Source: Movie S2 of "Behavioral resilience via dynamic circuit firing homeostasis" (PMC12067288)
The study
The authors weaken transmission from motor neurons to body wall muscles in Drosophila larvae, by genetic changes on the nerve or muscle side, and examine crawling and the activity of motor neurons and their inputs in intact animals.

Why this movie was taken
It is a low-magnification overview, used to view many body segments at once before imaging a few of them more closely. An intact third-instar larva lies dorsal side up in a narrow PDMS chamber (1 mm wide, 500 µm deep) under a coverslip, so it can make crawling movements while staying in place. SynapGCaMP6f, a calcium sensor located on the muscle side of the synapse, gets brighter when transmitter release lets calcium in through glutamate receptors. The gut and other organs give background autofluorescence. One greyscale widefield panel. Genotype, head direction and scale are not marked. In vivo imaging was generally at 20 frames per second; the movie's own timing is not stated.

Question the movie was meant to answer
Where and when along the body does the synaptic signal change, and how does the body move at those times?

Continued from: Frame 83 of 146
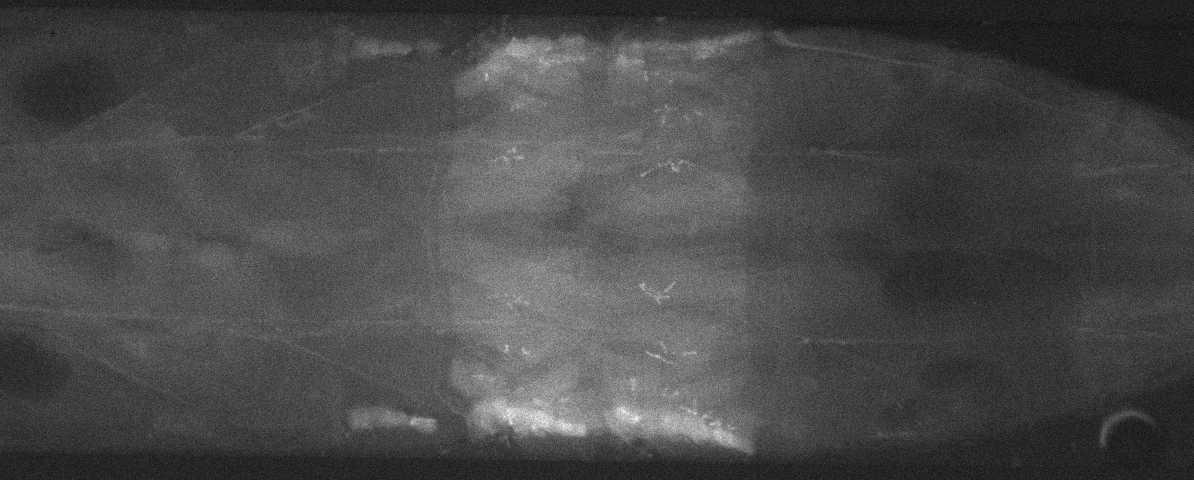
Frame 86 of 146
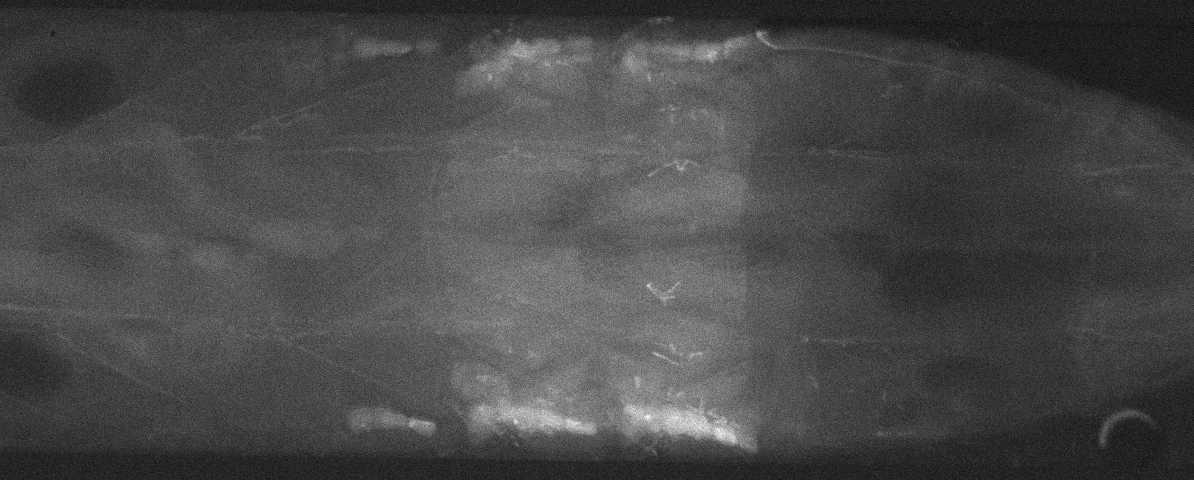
Motor drive has almost left the third segment's dorsal muscles, leaving the fourth to carry the wave there. In the third, the dorsal junctions fade almost completely over these three frames and SynapGCaMP6f haze keeps falling, while the lateral muscles dim more slowly, as in the segments behind. In the fourth, dorsal junctions stay sharp and the lateral muscles strengthen, most clearly on one side, so release there is probably still building.

The movement pause is ending. The rear ends of the fourth's lateral muscles and its dorsal junctions shift toward the tapering end while its leading border stays nearly fixed, so this segment is beginning to shorten well after synaptic calcium rose. The third's rear border hardly moves as its front is drawn forward, suggesting that it is starting to re-lengthen.

Beyond the front, a few very faint dorsolateral spots may mark early drive in a fifth segment, but they barely exceed noise.

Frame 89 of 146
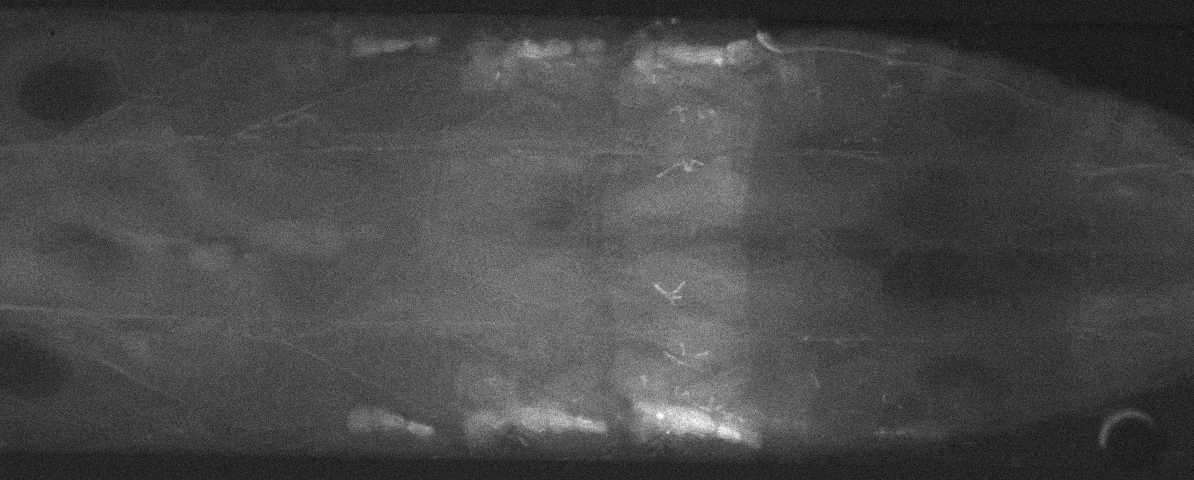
The fourth segment is now the main site of synaptic drive and is clearly shortening, while the third clears and lengthens. In the third, SynapGCaMP6f haze falls further and the lateral muscles dim on both sides, so glutamate release there is probably ending. In the fourth, the lateral muscles stay bright and the medial dorsal junctions stay sharp, but one more lateral dorsal junction fades slightly, so dorsal release may be at or just past its peak.

The fourth's rear border and junctions move steadily toward the tapering end while its leading border barely shifts. The front ends of the third's lateral muscles are carried forward more than their rear ends. This supports re-lengthening by the neighbour's pull, with little drive left to resist it.

Beyond the front, faint dorsolateral spots persist and weak lateral haze appears just past the border on both sides. Early drive in a fifth segment is therefore more likely, though still weak.

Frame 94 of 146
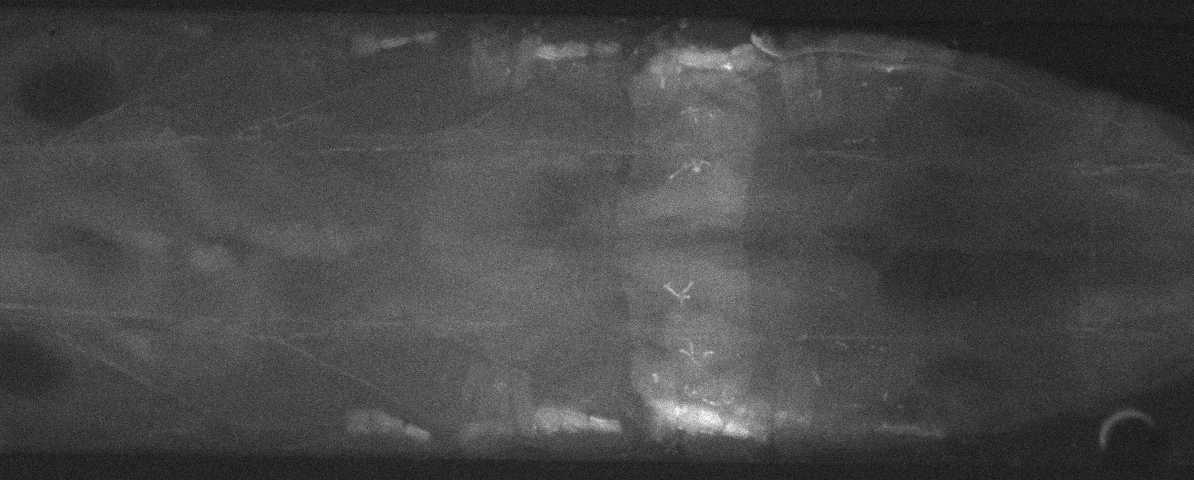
Motor drive is now passing from the fourth segment into a fifth. Just beyond the fourth's leading border, lateral SynapGCaMP6f haze strengthens on both sides, and scattered dorsolateral junctions become clearer and stay so over several frames. I now read the earlier faint spots as probable recruitment, though the fifth's dorsal haze is still low. In the fourth, the lateral muscles and medial dorsal junctions stay bright, so release there looks near a plateau.

The fourth segment is shortening strongly. Its rear border, dorsal junctions and the rear ends of its lateral muscles advance toward the tapering end while the leading border hardly moves, and a dark crease deepens along the rear border, probably where the body wall folds. Contraction again trails synaptic drive by about a segment.

The third segment's dorsal haze keeps falling, and what remains on its flank separates into a long lateral patch, drawn forward by the neighbour's pull, and thin bands running across the body axis near its rear. These bands are probably transverse muscles. In other larvae transverse muscles are recruited after the longitudinal ones (PMC6994239), so late drive to them could explain why lateral signal outlasts dorsal, although creases in the relaxing wall could look similar.

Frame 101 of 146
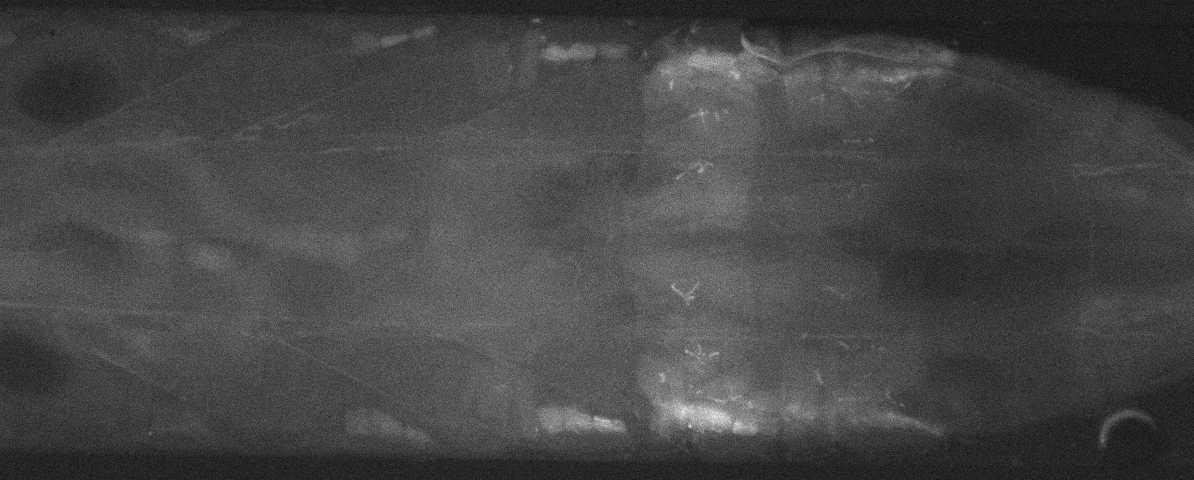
Motor neurons are now clearly driving the fifth segment as drive to the fourth starts to decline. In the fifth, SynapGCaMP6f haze strengthens in the lateral body wall on both sides, a long lateral muscle brightens on one flank, and branched dorsal junctions emerge nearer the midline, confirming the recruitment suspected earlier. The signal gives way to dim tissue toward the tapering end, so the front remains segmentally confined. Unlike in earlier segments, lateral signal here is at least as early as dorsal, so the dorsal-then-lateral order may not be a fixed rule; body curvature and focus could also affect it.

In the fourth, dorsal haze falls while medial junctions and lateral muscles stay bright, so release is probably just past its peak dorsally. Shortening slows: the rear border and junctions creep forward, and the leading border barely moves. The outline kinks inward near the fourth–fifth border on one side, probably where the wall buckles.

The third's rear lateral patches fade almost away, consistent with drive ending there.

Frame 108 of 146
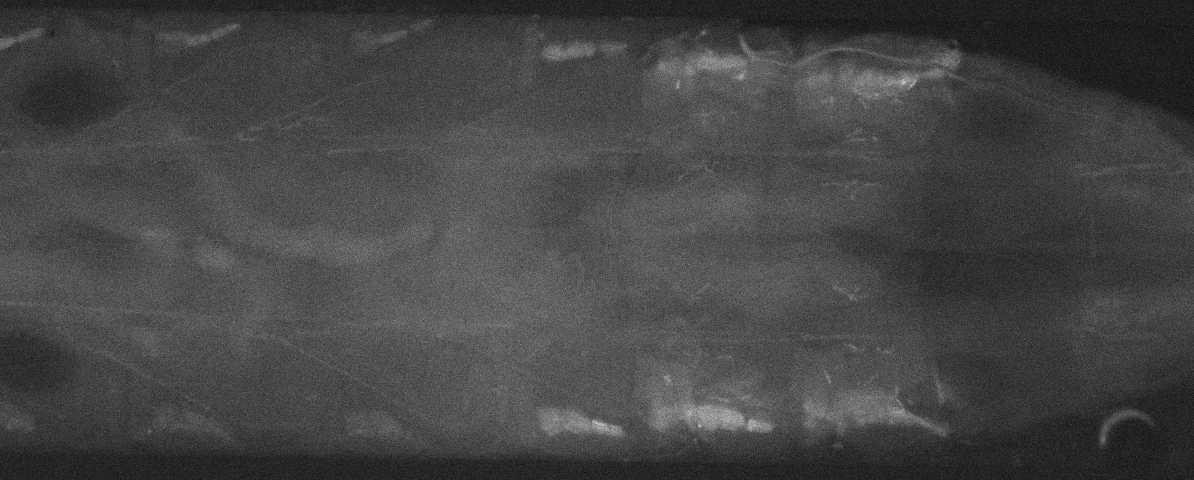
The wave is now handing over from the fourth segment to the fifth. In the fourth, dorsal SynapGCaMP6f haze collapses over these seven frames and the junctions nearest the midline fade to faint traces, so glutamate release there has probably dropped sharply. Its lateral muscles dim more slowly, the same order of clearing as in the segments behind. In the fifth, branched dorsal junctions sharpen and the lateral muscles brighten on both flanks, with no convincing rise beyond its leading border.

Shortening is entering the fifth: its rear border and dorsal junctions shift slightly toward the tapering end while its leading border stays nearly fixed. The fourth's rear border hardly moves as its front is drawn forward, so it is probably starting to re-lengthen.

Far behind, two neighbouring re-extended segments, the first and the one at the rear edge of the view, brighten on both flanks almost together, beginning around frame 100. The patches stay in place as they brighten, and faint bands crossing the body axis appear beside them in the first segment, while no dorsal junctions light. Renewed lateral drive, perhaps to transverse muscles, is therefore more likely than muscle sliding into view, and near-simultaneous onset argues against a second travelling wave. In freely crawling larvae, lateral transverse muscles contract together across segments between waves (PMC10409504); here the front of the wave is still moving, so that link is a guess.

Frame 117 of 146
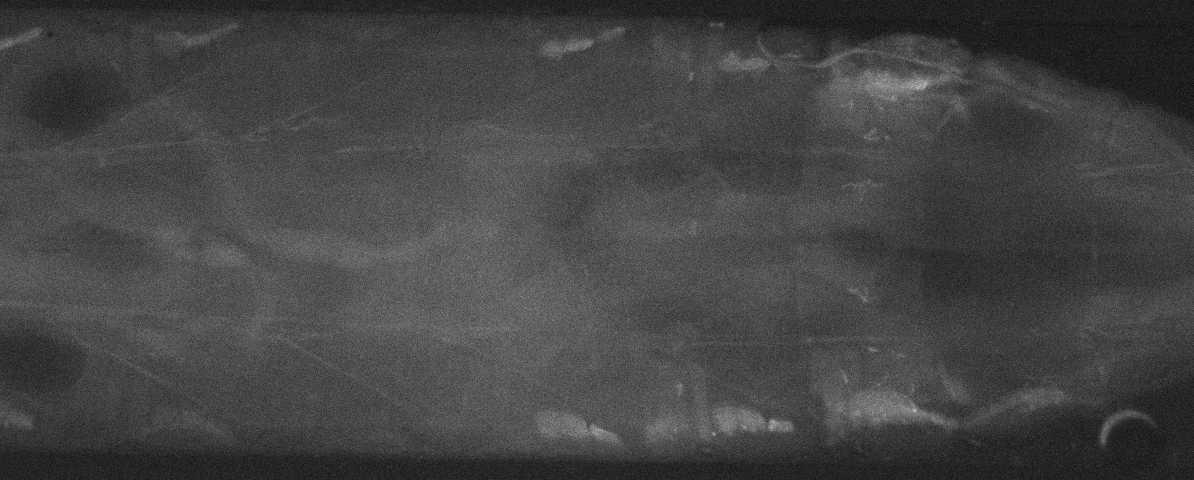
Motor drive is now concentrated in the fifth segment, while the fourth switches off. In the fourth, the last dorsal junctions disappear, SynapGCaMP6f haze thins and the lateral muscles dim on both flanks, leaving lateral patches and thin transverse bands near its rear, as the third did earlier. Release onto the dorsal muscles has probably fallen to low levels. In the fifth, branched dorsal junctions persist and the lateral muscles stay bright, strengthening on one flank.

The fifth is now clearly shortening: its rear border and dorsal junctions advance toward the tapering end while its leading border hardly moves. The fourth's lateral muscles are carried forward as the third's stay in place, which supports re-lengthening behind the wave.

Ahead, lateral streaks brighten on both flanks from about frame 114, without clear dorsal junctions. A sixth segment is probably being recruited laterally first, as in the fifth, although a flank turning into view could contribute.

Far behind, the second segment's lateral streaks complete a steady fade, so its drive has ended. The first segment and its rear neighbour instead keep their lateral patches, in place and without dorsal junctions. This steady pattern does not advance like a wave.

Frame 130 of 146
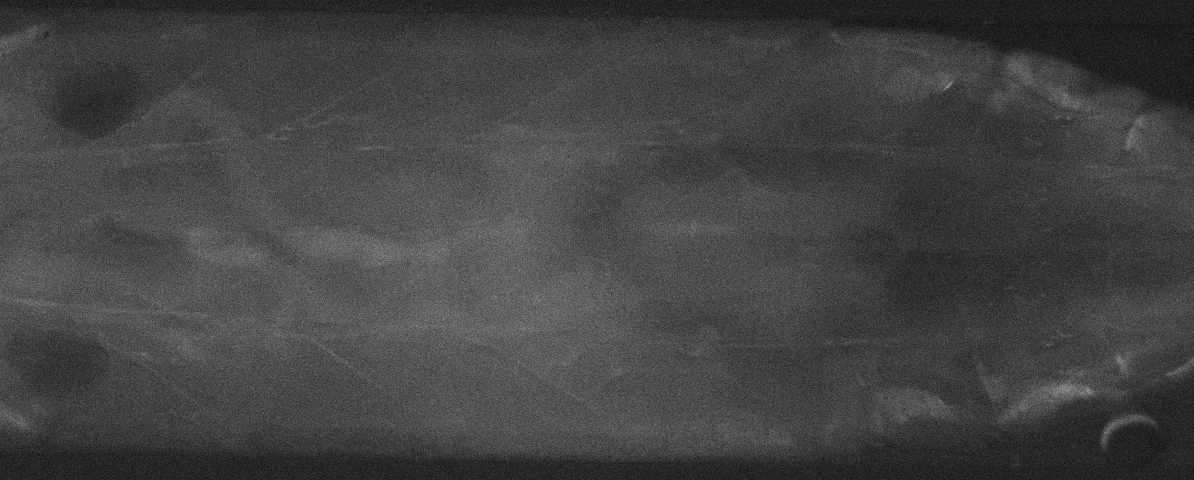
The wave is leaving the fifth segment and reaching the narrow segments at the tapering end. In the fifth, dorsal junctions fade first, nearly gone by about frame 126. Its lateral muscles follow, leaving a bright spot at the front end of one, so glutamate release there has probably fallen sharply. Lateral SynapGCaMP6f strengthens in the sixth on both flanks, with only brief, faint dorsal spots, and short bright bands appear farther ahead. Drive has probably reached a seventh segment, though curved or folded body wall could brighten some of these.

The fifth–sixth border now moves clearly toward the tapering end as the outline notches there, so the sixth is being compressed from behind. The fifth's rear edge moves less, suggesting re-lengthening.

Behind, the third's and fourth's lateral signals disappear, consistent with drive ending. The first segment's late lateral patches also fade by frame 130, while those of the segment at the rear edge stay bright on both flanks, so that segment may still be driven. The dark ovals and gut drift toward the tapering end, as if internal organs are catching up once the body wall has passed the wave forward.

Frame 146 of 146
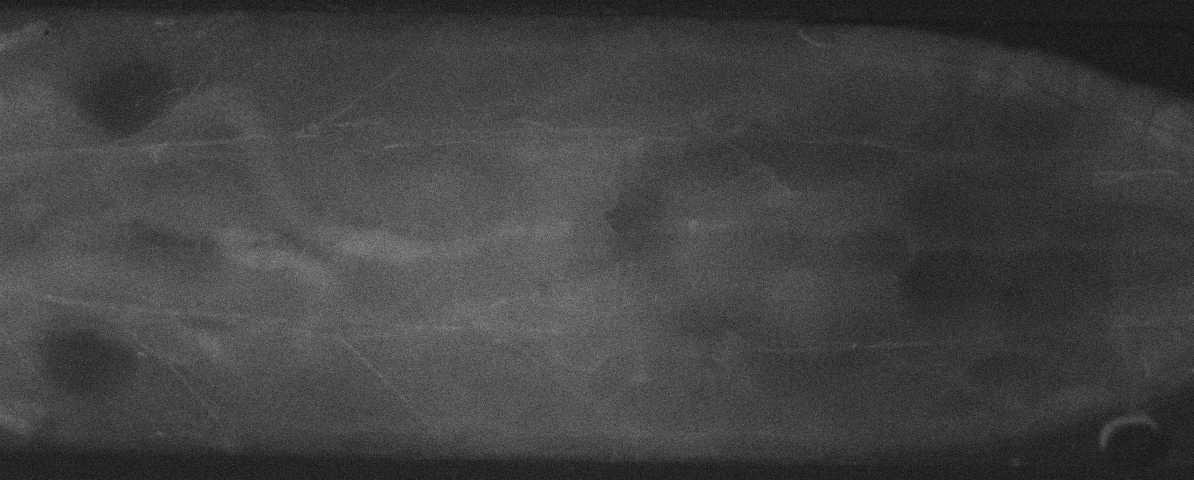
The motor wave is ending: synaptic drive runs out at the tapering end and the larva returns to a rest-like state. SynapGCaMP6f clears in the order the segments were recruited. The fifth's remaining lateral signal is gone by about frame 138, the sixth's lateral muscles fade mostly between frames 141 and 146, and the short bands farther ahead go last. This ordered loss strengthens the case that those bands were a seventh segment being driven, although wall unfolding could also dim them.

As drive falls, the notched outline smooths into an even taper, as expected if the last segments relax and re-lengthen. The dark ovals and gut keep drifting toward that end, and the ovals come back close to where they began, so internal organs are still settling after the wall signal fades.

At the rear edge of the view, paired lateral patches remain bright and stay in place, but no dorsal junctions light in the segment holding the ovals, so no second wave has travelled into view. The patches could be tail segments held active between waves, as reported for longitudinal muscles near the tail (PMC10409504), or a new wave gathering. The complete sequence fits one forward crawling wave, as the authors describe this movie, which makes the tapering end the head. Without a marked genotype, it cannot show whether the circuit compensates.

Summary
Motor neurons release glutamate onto body wall muscles, and SynapGCaMP6f reports the resulting calcium entry. At frame 1 the larva was nearly at rest in view. Drive rose in the segment farthest from the tapering end from about frame 5, then reached the second from about frame 25, the third around 38–44, the fourth around 61–74, the fifth around 86–101, the sixth from about 114 and probably a seventh by 130. A lit patch behind the first segment shows that the wave had probably started closer to the tail. Left and right muscles were driven together, and neighbouring segments overlapped. Each clearly visible segment stayed extended as its signal rose, shortened by about a third, then apparently re-lengthened as the next shortened. Signal faded in roughly the same order, and by frame 146 the outline was smooth again. The authors describe a forward-crawling wave, so the tapering end is the head. Lateral patches also lit on both flanks of the first segment and the one behind it almost together, around frames 100–105; at the rear edge they persisted to the end.

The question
The movie answers clearly where and in what order synaptic signal changes, but only partly when, because its time scale is not stated. A band of transmission moves segment by segment toward the head (frames 56, 74, 94), usually spanning two segments, one strong and one rising. Movement follows: the strongly lit segment compresses from its rear border while its weakly lit neighbour remains extended. The fourth segment shows this best, lit but long at frame 74 and shortened at 94. Events in the sixth and seventh are less certain because the wall curves and folds. The late lateral patches behind the wave stay in place and show no tail-to-head order, so they are not a second wave travelling through the view. The movie cannot test compensation, since genotype is unmarked and there is no comparison.

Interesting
1. Lateral signal outlasts dorsal signal in the first five segments (frames 74, 94), and in the third and fourth part of what remains is thin bands crossing the body axis. These are probably transverse muscles, which other larvae recruit after the longitudinal ones (PMC6994239, PMC4980426). The pattern is clear; slow sensor clearance or edge-on viewing could add to it. Imaging identified muscles from the side, alongside motor neuron calcium, would test this.

2. The near-simultaneous lateral patches around frames 100–105 differ from the segment-by-segment wave. They may be early synchronous drive to transverse muscles, which contract together between waves in freely crawling larvae (PMC10409504). The brightening is clear, the muscle identity a guess. Recording several waves in side view while silencing those motor neurons would help.

3. The dark ovals, possibly gonads, shift tailward by about a quarter of a segment by frame 56, stay there until about 116 and return by 146, partly independently of the wall. Body fluid pressure and organ attachments could cause this. The displacement is clear, the mechanism uncertain. Labelling the organs and tracking them with the wall, with and without the chamber, would help.

